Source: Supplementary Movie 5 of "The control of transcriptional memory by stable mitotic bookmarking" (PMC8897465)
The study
The authors ask whether GAGA factor (GAF), a DNA-binding protein, affects how genes are switched back on after nuclear division. They film transcription in living embryos with normal or reduced maternal GAF.

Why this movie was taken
It is the control for GAF knockdown. The embryo carries RNAi against white, driven in the mother's germline by mat-alphaTub-Gal4 and nos-Gal4. One copy of the endogenous scylla gene carries 24 MS2 repeats. Red is His2Av-mRFP (histone, nuclei). Green is MCP-eGFP, which binds MS2 RNA; bright green spots mark scylla transcription sites, over diffuse unbound MCP-eGFP. Single merged panel, maximum projection of 21 confocal planes 0.5 µm apart, acquired every 5.45 s. Printed scale bar 10 µm. The last frame reads 47:03 min, nc14 (nuclear cycle 14); the first has no clock, so the clock's zero is uncertain. The view is probably ventral, but this is not confirmed.

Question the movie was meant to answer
When and in which nuclei do scylla transcription spots appear in a control embryo, before and after nuclear division?

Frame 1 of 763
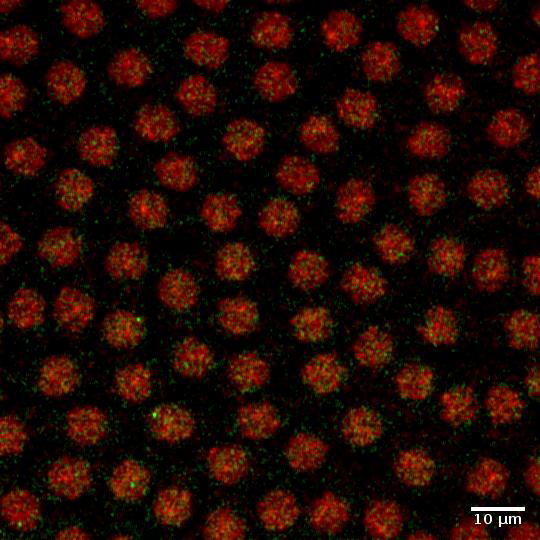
This is a syncytial Drosophila embryo: nuclei share one cytoplasm, lie just beneath the surface and divide almost in synchrony, with no membranes fully enclosing them yet. Each mitosis condenses the chromosomes and stops transcription, so zygotic genes must be switched on again in every short interphase. GAF opens chromatin at many promoters and, in other work, stays on part of its sites through mitosis, which makes it a candidate for helping genes restart. The white RNAi should leave maternal GAF intact, so this embryo sets the normal timing of scylla activation. Only one scylla allele carries MS2, so each nucleus should show at most one main spot, where MCP-eGFP gathers on nascent RNA.

The nuclei are at the end of an interphase, probably already entering prophase: they are still round and about 7–8 µm across, but His2Av is coarsely grainy rather than smooth, and diffuse MCP-eGFP is several times stronger over the nuclei than in the cytoplasm between them. Their wide spacing fits nc12, though density alone does not settle it. Transcription of scylla is sparse. Clear spots mark only a handful of nuclei, mostly in one neighbourhood, while the rest show just grainy, unbound MCP-eGFP. This probably catches the last activity before mitosis, but one frame cannot show whether these sites are starting, bursting or stopping.

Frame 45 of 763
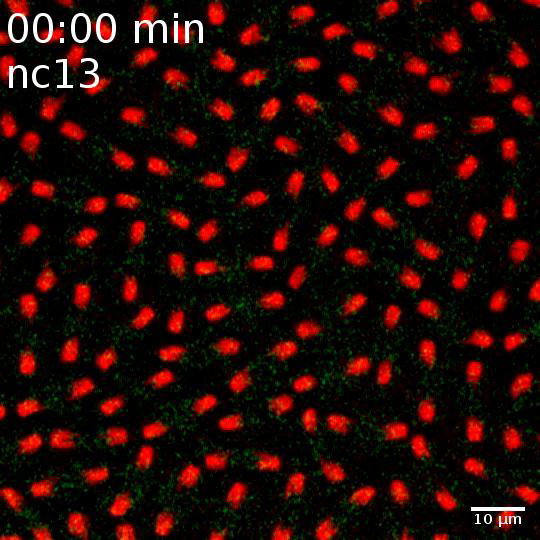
The nuclei have passed through the mitosis that ends nc12, and their daughters are entering nc13 with scylla silent. The few scylla spots at the start were therefore late nc12 activity, caught as mitosis began.

Within about 40 s the chromosomes condensed and began to align. Spots did not vanish at once: over the first 45 s they appear in several nuclei in different parts of the field, even as chromosomes condense. They then drop out, the last isolated one lying beside a condensed plate at about 75 s, and none is clear through the rest of metaphase. That order fits polymerases already elongating when new initiation stopped, followed by release of the nascent RNA. The chromosomes held at metaphase for over a minute, probably while the spindle checkpoint waited for full attachment. Sister chromatids then separated within tens of seconds, with nuclei across the middle ahead of those toward either edge. Such staggering fits the mitotic waves that Cdk1 activity sends through syncytial cytoplasm.

His2Av now marks roughly twice as many small, dense masses, many still trailing chromosome arms toward the old midzone, so they are in late anaphase or early telophase. MCP-eGFP stayed concentrated around the condensed chromosomes throughout metaphase and spread into the cytoplasm only as sisters separated. It was probably held in the spindle region until then. The clock zero sits at this division, before any nc13 reactivation.

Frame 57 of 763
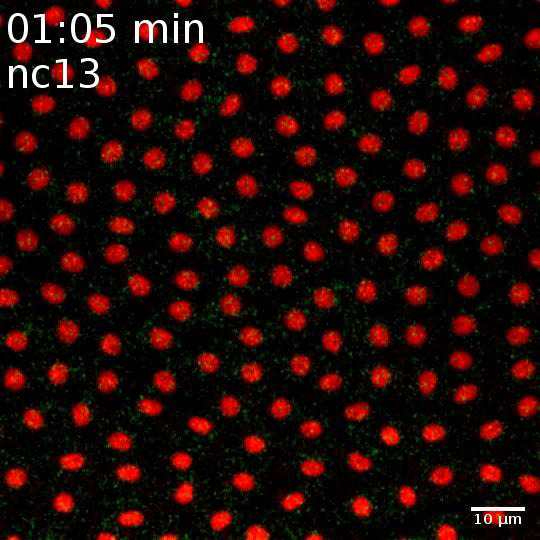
The daughters are leaving mitosis and rebuilding interphase nuclei, but scylla has not restarted. The trailing chromosome arms were drawn in within about 20–30 s, leaving compact masses.

Over the next half minute the masses rounded up and swelled to about 4 µm, and His2Av dimmed as the same histone spread through a larger volume. Falling Cdk1 activity and phosphatases probably drive this, letting envelopes reform and import resume. Nuclei across the middle are rounder and dimmer, while many near one edge remain dense and oval, so the stagger seen at anaphase has carried into decondensation. The sisters have also settled into a more even array, probably spaced by their microtubule asters.

MCP-eGFP grains lie over many nuclei but none stands out as a stable spot. Polymerase may not yet have reloaded, or too few MS2 repeats have been transcribed to detect.

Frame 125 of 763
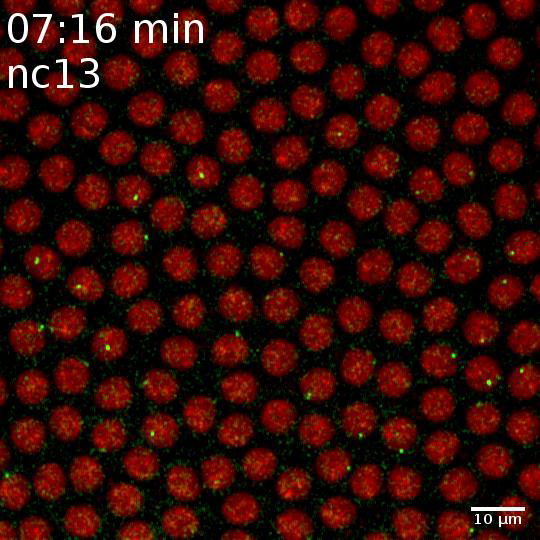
Scylla transcription has restarted, but only in a minority of nuclei and only after they had largely rebuilt. Swelling was fastest early: nuclei grew from about 4 µm to over 5 µm by 02:10, then slowly to about 7 µm, while His2Av dimmed as chromatin spread. Nuclear import probably drives this growth, and the decondensation lag seen near one edge is no longer obvious.

Through 04:10 no stable spot stood out. The first faint ones appeared around 05:05, brighter ones by 06:10, and now roughly two dozen of some 130 nuclei carry one, mainly in two groups on either side of a quieter middle. Because nuclei reformed minutes before scylla fired, decondensation alone does not set the timing; promoter opening, polymerase loading and elongation into the MS2 repeats probably add the delay.

Some spots persist over a minute while at least one has dimmed, which suggests bursting, though movement of the locus could contribute. The patchiness may reflect local activators or chance.

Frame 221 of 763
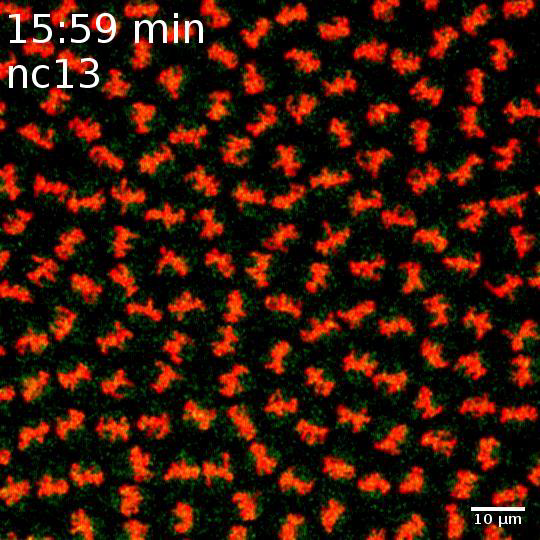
Scylla activation spread through nc13 until more than half of the nuclei carried a spot at once, then the next mitosis shut it off. By 11:37 spots had appeared across the field, including the formerly quiet middle, so the earlier patchiness was at least partly a matter of timing rather than fixed zones. Many active loci held their spots for minutes, some for five or more, so nc13 firing is more sustained than isolated short bursts; the rest were off, or below detection.

From about 12:50 MCP-eGFP began to fill the nuclei, rising roughly threefold over them by 14:15 while the cytoplasm changed much less. At the same time His2Av turned grainy as chromosomes condensed. The protein probably enters as nuclear envelopes become leaky and is then held in the spindle region; in other fly embryos free tubulin also concentrates in this nuclear space (PMC4114980). Bright spots persisted across most of the field at 14:15, probably from polymerases already elongating. They then went out first in the middle, where nuclei reached prometaphase first, and last toward one later edge. Loss therefore follows each nucleus's mitotic progress, probably through Cdk1 blocking initiation and nascent transcripts being released.

Now the chromosomes are aligned at or near metaphase, with no clear spots, and MCP-eGFP haze surrounds and flanks each plate.

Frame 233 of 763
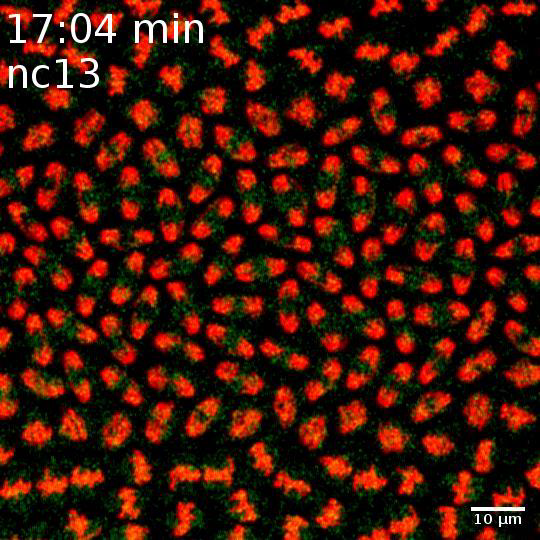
The embryo is now launching the division into nc14, and scylla stays silent as anaphase spreads outward from the middle of the field. The chromosome plates barely changed until about 16:31, probably still awaiting checkpoint release. Plates in the middle thickened within the next 11 s, and sisters were visibly parting by 16:53. By 17:04 most there are compact masses about 4–6 µm apart, some still trailing arms. Further out, sisters are just splitting, while nuclei toward two opposite edges remain in metaphase.

The front moved outward at very roughly 0.5–1 µm/s, repeating the middle-first order of the previous mitosis. Each nucleus presumably activates APC/C locally, cleaving cohesin, with timing inherited from the earlier Cdk1 wave; the prometaphase lag seen near these edges supports this.

No stable scylla spots appear, even where anaphase is advanced. MCP-eGFP haze now lies between many sister masses, consistent with retention in the spindle region rather than binding to new transcripts.

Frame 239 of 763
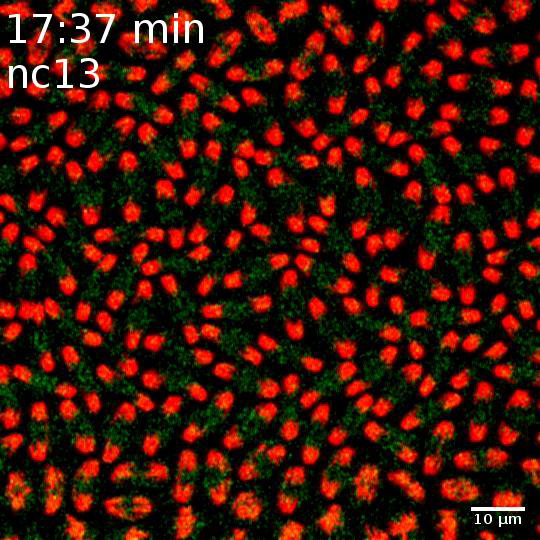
The division into nc14 is now nearly complete across the field, with most nuclei in late anaphase or early telophase and scylla still silent. The anaphase front kept moving outward at about 0.4–0.6 µm/s, leaving only nuclei near the two opposite edges just splitting or still in metaphase. As the middle divided, these outer nuclei were also pushed outward by roughly 1 µm in half a minute, probably by the elongating spindles behind the front.

Behind the front, sisters keep moving apart, but more slowly: one pair went from about 6 to 8 µm in the first 11 s, then to only about 9.5 µm by 17:37. This probably reflects spindles elongating as midzone microtubules slide, then reaching their limit as non-sister masses crowd together. Trailing arms have largely been drawn in, and His2Av marks dense masses about 3 µm across that have not yet begun to swell.

MCP-eGFP haze has widened between separating sisters and is excluded from the dense chromatin, supporting retention in the spindle midzone. Without stable spots, nothing indicates that scylla has restarted, even in the most advanced nuclei.

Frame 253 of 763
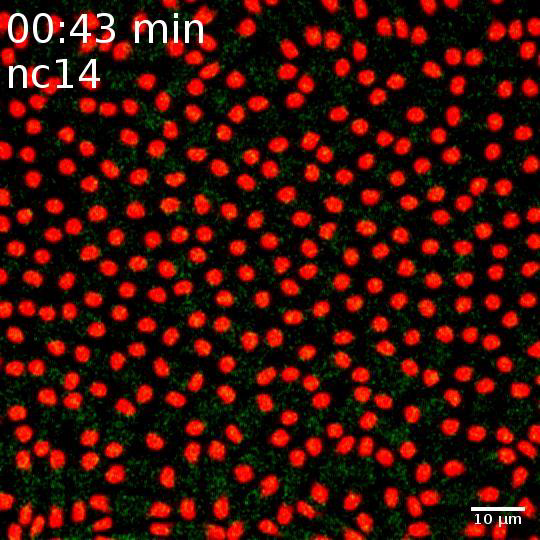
The embryo has finished its last syncytial division and is entering nc14, with daughters starting to rebuild nuclei while scylla stays silent. Sisters near the two opposite edges had largely separated by the clock reset, about half a minute after the previous frame, and most trailing chromosome arms elsewhere had been drawn in. Over the next 43 s the wedge-shaped chromatin masses rounded up but stayed about 3 µm across, so shape recovered before obvious swelling. Envelope reassembly has probably begun, with import-driven growth still to come.

The outward push has now reversed. From about 00:10 nuclei toward both opposite edges start moving back toward the middle, gathering speed and covering about 1.5–2 µm by 00:43, while the middle stays put. Collapse of the elongated spindles and recoil or contraction of the cortex could both pull them in.

The middle-first order persists: nuclei there are round and evenly spread, while many edge sisters remain oval and paired. Astral microtubules probably push neighbours apart and erase the sister pairing.

MCP-eGFP haze between sisters has faded in the middle but lingers near one edge, as expected if midzones disassemble in the same order and free the protein to disperse. The grains over chromatin do not persist as spots, so reactivation is not yet detectable.

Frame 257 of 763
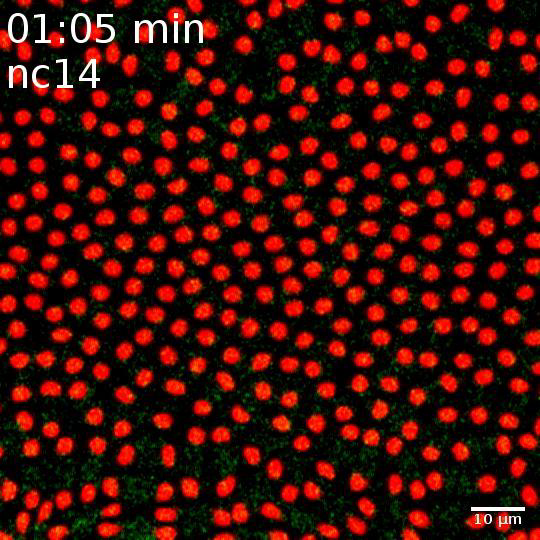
The newly formed nc14 nuclei are being drawn back toward the middle of the field as they begin to swell, while scylla stays silent. Over 22 s, nuclei in the outer parts of both opposite sides move inward by about 2–3 µm, faster than in the previous interval, and those in the middle shift much less. Because the movements oppose each other, simple embryo drift cannot explain them. The same outer nuclei had been pushed outward by only about 2 µm as the middle divided, so the inward movement has already undone that displacement. Elastic recoil of the cortex may have started it, but something else, such as active cortical contraction or the collapse of the spindles that held nuclei apart, probably carries it further.

Middle nuclei are rounder and more evenly spaced but only a few per cent wider, so import-driven growth is just starting. Some edge sisters remain oval and paired, so the lag persists.

MCP-eGFP haze has thinned further in the middle but persists near one edge, matching later midzone disassembly. Grains over chromatin still change from frame to frame rather than persist, so they are not evidence of transcription.

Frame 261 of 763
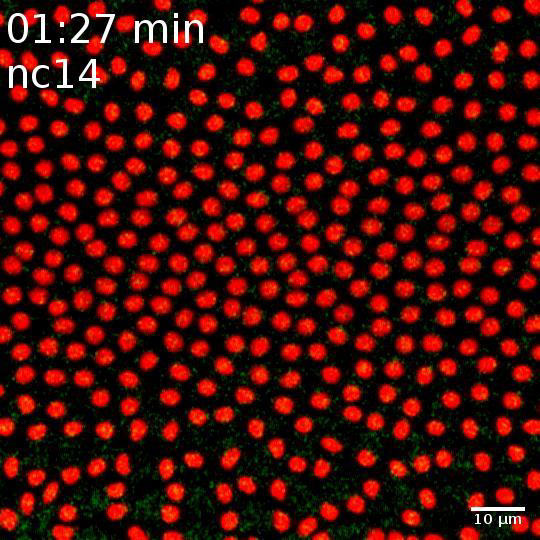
The nc14 nuclei keep sweeping back toward the middle of the field while they rebuild, and scylla remains silent. Nuclei in the outer parts of both sides move inward by another 2.5–4 µm in 22 s, while those along the middle shift by about 1 µm. The movement has been gathering speed since it began, from below 0.05 µm/s near 00:20 to about 0.2 µm/s near the later-exiting edge now, and the nuclei there have come in by some 8 µm. That is several times the roughly 2 µm they were pushed out, so simple elastic return to their former positions cannot account for it. Active actomyosin contraction, or loss of the spindles and asters that kept nuclei apart, probably contributes. Because the movement converges, middle nuclei are now packed closer, some almost touching, whereas spacing toward one edge remains looser and less regular.

Swelling continues slowly: middle nuclei are slightly larger and dimmer in His2Av, while some edge nuclei are still small, oval and dense.

MCP-eGFP haze persists mainly near one edge, and grains over chromatin still do not hold as spots. At 01:27 this silence is expected, since in nc13 the first spots appeared only around five minutes.

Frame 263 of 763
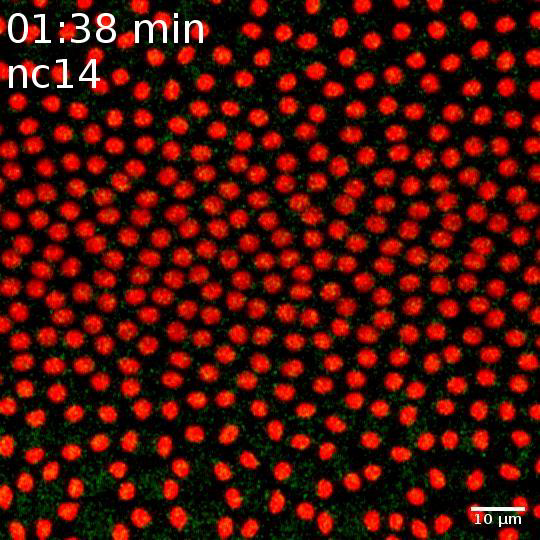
The nc14 nuclei keep converging on the middle while they rebuild, and scylla stays silent. Nuclei nearest the later-exiting edge appear to move inward by about 4 µm and those at the opposite edge by about 1.7 µm in one 11 s step. This apparent surge should not be read as biology: diffuse MCP-eGFP brightens abruptly across the whole field in the same step, so imaging was probably readjusted, and a short pause or a change of focus would exaggerate the movement. What is secure is the pattern. Nuclei along a line near the middle hardly shift, and displacement grows with distance from it, so the whole nuclear layer is being compressed. Cortical contraction after Cdk1 activity falls could drag nuclei inward in this way. The asymmetry may reflect later mitotic exit at the faster edge.

Middle nuclei are visibly larger and dimmer in His2Av, consistent with import-driven swelling and chromatin spreading. Nuclei at the faster edge remain denser and often oval, preserving the lag. MCP-eGFP haze persists there too, and no grain holds as a transcription spot.

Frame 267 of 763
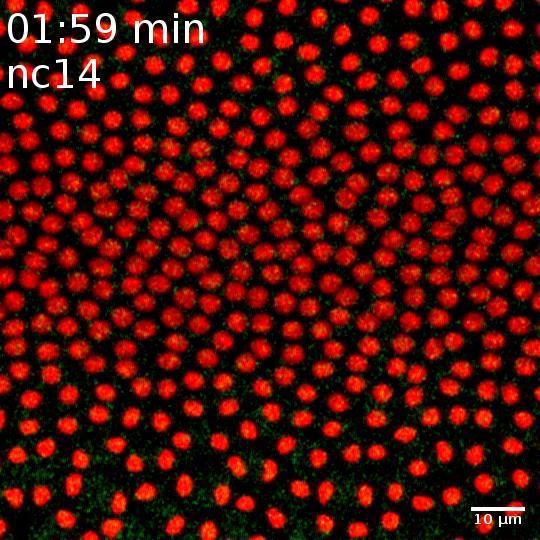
The inward sweep of nc14 nuclei continues from the later-exiting side while the opposite side comes to rest, and scylla stays silent. Nuclei near the later-exiting edge move about 2.5 µm in each 11 s step, 0.22–0.24 µm/s, much as before the imaging adjustment. Those at the opposite edge cover only about 0.7 and then 0.2 µm, so their inward movement is ending.

Middle nuclei, nearly still before, now shift about 1.8 µm toward the side that is stopping, so the line of no movement has moved that way. The side that left mitosis first is finishing its movement first, while the later-exiting side now dominates the flow and still compresses the layer, leaving many middle nuclei almost touching. This order suggests that each region's movement is timed by its own mitotic exit; contraction or recoil of the cortex could supply the force.

Middle nuclei continue to grow and dim in His2Av, while nuclei near the later-exiting edge remain small and dense with lingering MCP-eGFP haze. Grains over chromatin do not persist as spots, so reactivation remains undetected.

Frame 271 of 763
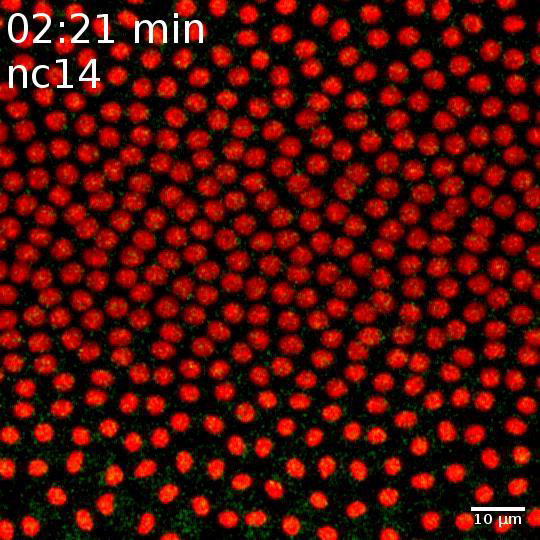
The nc14 nuclei have stopped converging from both sides and now all drift one way, toward the edge that stopped first. Nuclei there had been moving inward but have turned and shift outward by about 1 µm over 22 s. Middle nuclei move about 1.5–2 µm and those at the later-exiting edge about 4 µm. The gradient means the layer is still being compressed, probably because the inward movement started later on that side and so ends later; whole-embryo drift could add a uniform component. The later-exiting edge is now decelerating too, from about 0.22 to 0.17 µm/s, as either a fading contraction or a relaxing elastic cortex would.

Nuclear growth continues: middle nuclei are larger and dimmer in His2Av again, while those near the later-exiting edge remain smaller and denser, though somewhat rounder. MCP-eGFP haze is receding there but has not gone, suggesting midzone disassembly is nearly finished. A few grains over chromatin look brighter, but none persists between frames, so scylla restart is still undetected.

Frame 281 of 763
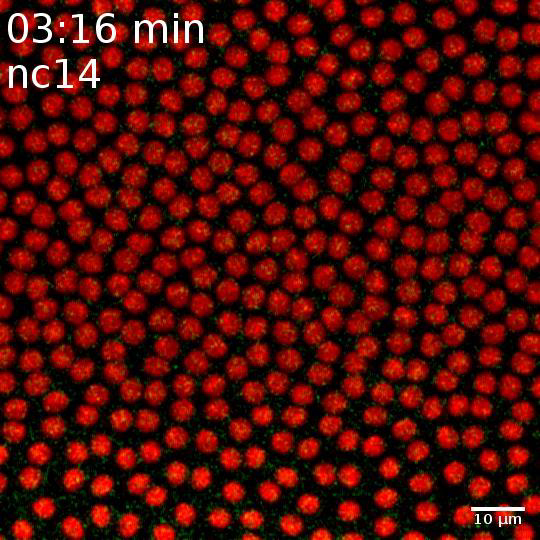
The compressed layer of nc14 nuclei has begun to spread apart again, while scylla stays silent. For the first 22 s, nuclei near the later-exiting edge still move inward, by about 2 µm. They reverse at about 02:43 and travel outward by nearly 3 µm, speeding up to about 0.14 µm/s. Nuclei toward the opposite edge move outward by about 3.5 µm overall and are coming to rest, while the middle shows little net shift. These opposed movements show real cortical re-expansion, which drift cannot explain. Simple overdamped recoil should not overshoot and accelerate back. A transient actomyosin contraction that is now relaxing fits better, probably with regrowing asters pushing crowded nuclei apart.

Middle nuclei reach about 4.5 µm as import-driven growth continues. Later-exiting nuclei have become rounder and dimmer in His2Av, so they are catching up. MCP-eGFP haze there has largely dispersed, as expected once midzones disassemble. No grain holds as a spot, which at 03:16 is still earlier than nc13 reactivation.

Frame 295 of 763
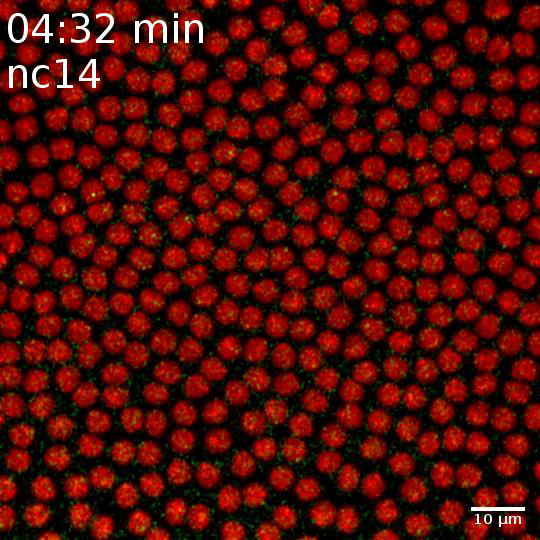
The layer of nc14 nuclei finishes re-expanding and settles, and scylla begins to restart. All regions now shift toward the later-exiting edge, by about 1.5–2 µm at the opposite edge, 3 µm in the middle and 6–7 µm nearest the later-exiting edge. That gradient means real stretching of the layer, although a shared drift could contribute. Speed near the later-exiting edge falls from about 0.15 µm/s to almost zero by the end. Cortical tension has probably come back into balance after the earlier contraction.

Later-exiting nuclei have swollen to about 4.5 µm and dimmed in His2Av, so they nearly match the rest, at about 4.7 µm, and the division stagger is almost erased.

Isolated MCP-eGFP points came and went from about 03:38, and by 04:10 a few held over the same nuclei for 20–30 s, so they are probably the first nascent scylla RNAs. About a dozen candidates stand out now, mostly faint and outside the later-exiting zone; the general MCP-eGFP level also stepped up just before this frame, which may make the faintest easier to see. Nearly all nuclei remain silent. The restart comes about as long after division as nc13's first spots near 05:05.

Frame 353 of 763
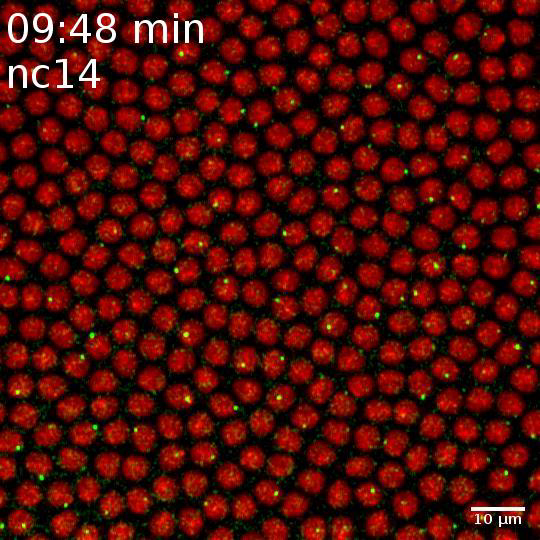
Scylla has now clearly restarted in nc14, and fast. From about a dozen candidate spots at 04:32, some 50 nuclei carry one by 05:27 and about 80 by 05:50, with the middle band of the field filling first. Activation has reached most of the field by about 07:16, including regions toward the edges. The middle left mitosis first, so this order may partly reflect mitotic timing, although local activators could also contribute.

Thereafter the active fraction levels off at about one nucleus in three at any moment, lower than the just over half reached late in nc13. The active set keeps changing: only about half of the spots are still on 45 s later, and some 70% of nuclei have shown a spot lasting about 40 s or more by now. Most loci therefore fire in intermittent bursts, so the steady fraction hides widespread use of the gene. A few loci are different and stay on almost continuously for four minutes or more.

Nuclei reach only about 5 µm, so swelling has slowed, and no large cortical flow remains. Many spots sit at the rim of the His2Av signal or just outside it; the locus probably lies near the nuclear periphery, though projecting through depth could exaggerate this.

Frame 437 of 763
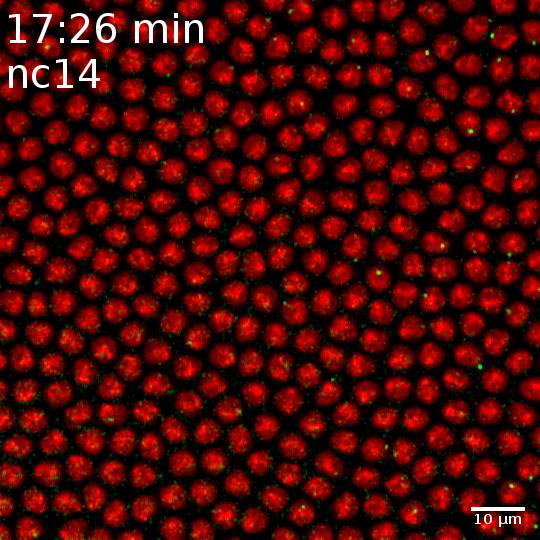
Scylla activity in nc14 is now declining, and unevenly. About a third of nuclei still carry spots at any moment until about 13:30, but from 12:21 the spots already become scarcer in one half of the field. The total then falls steadily, to about 80 by 14:10 and roughly 30 by 17:26, and the imbalance sharpens until about four in five of the remaining spots lie in the opposite half. No chromosomes condense, so mitosis is not the cause this time. Fewer or shorter bursts probably follow local loss of activator or gain of a repressor as patterning sharpens. Unbound MCP-eGFP grains also fade, so bleaching or less available MCP-eGFP may hide weak spots, though neither readily explains a bias that was absent when spots first filled the field, unless imaging depth also differs across it. One nucleus keeps its spot almost without interruption from 13:37 to 17:26, suggesting sustained or rapidly repeated firing at some loci.

Nuclei stay about 5 µm wide, while His2Av, fairly even before, gathers into bright central patches. This probably reflects pericentromeric heterochromatin clustering into chromocentres, known from other work on the long nc14 interphase.

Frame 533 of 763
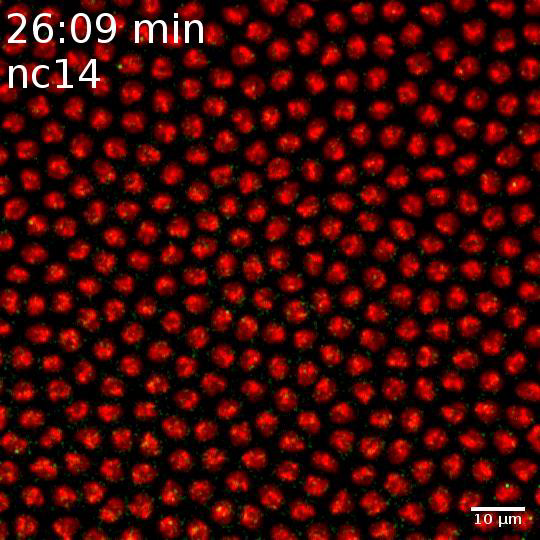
Scylla transcription now shuts down almost completely, including in the half that had stayed active. Some 20 spots remain at 18:42 and about ten by 20:00, and from then on only about 3% of nuclei show one at a time, mostly faint. One brighter spot near the formerly active edge at 23:15 shows that firing is not fully abolished, and the last minute or so brings slightly more, scattered over the field. His2Av shows no mitotic condensation, so loss of activator, gain of repressor or a closing promoter is more likely. Unbound MCP-eGFP grains persist, so the reporter is not exhausted, though bleaching or loci moving deeper than the imaged stack could hide weak bursts.

Meanwhile the nuclei narrow from about 5 to nearer 4.3 µm and become less round, while their array barely moves, leaving wider gaps. They are probably beginning to elongate along the apical–basal axis, which microtubules and lamina proteins drive during cellularization in other work; this projection cannot show their length. The central His2Av patches sharpen, consistent with continued chromocentre clustering and tighter packing within a narrower profile.

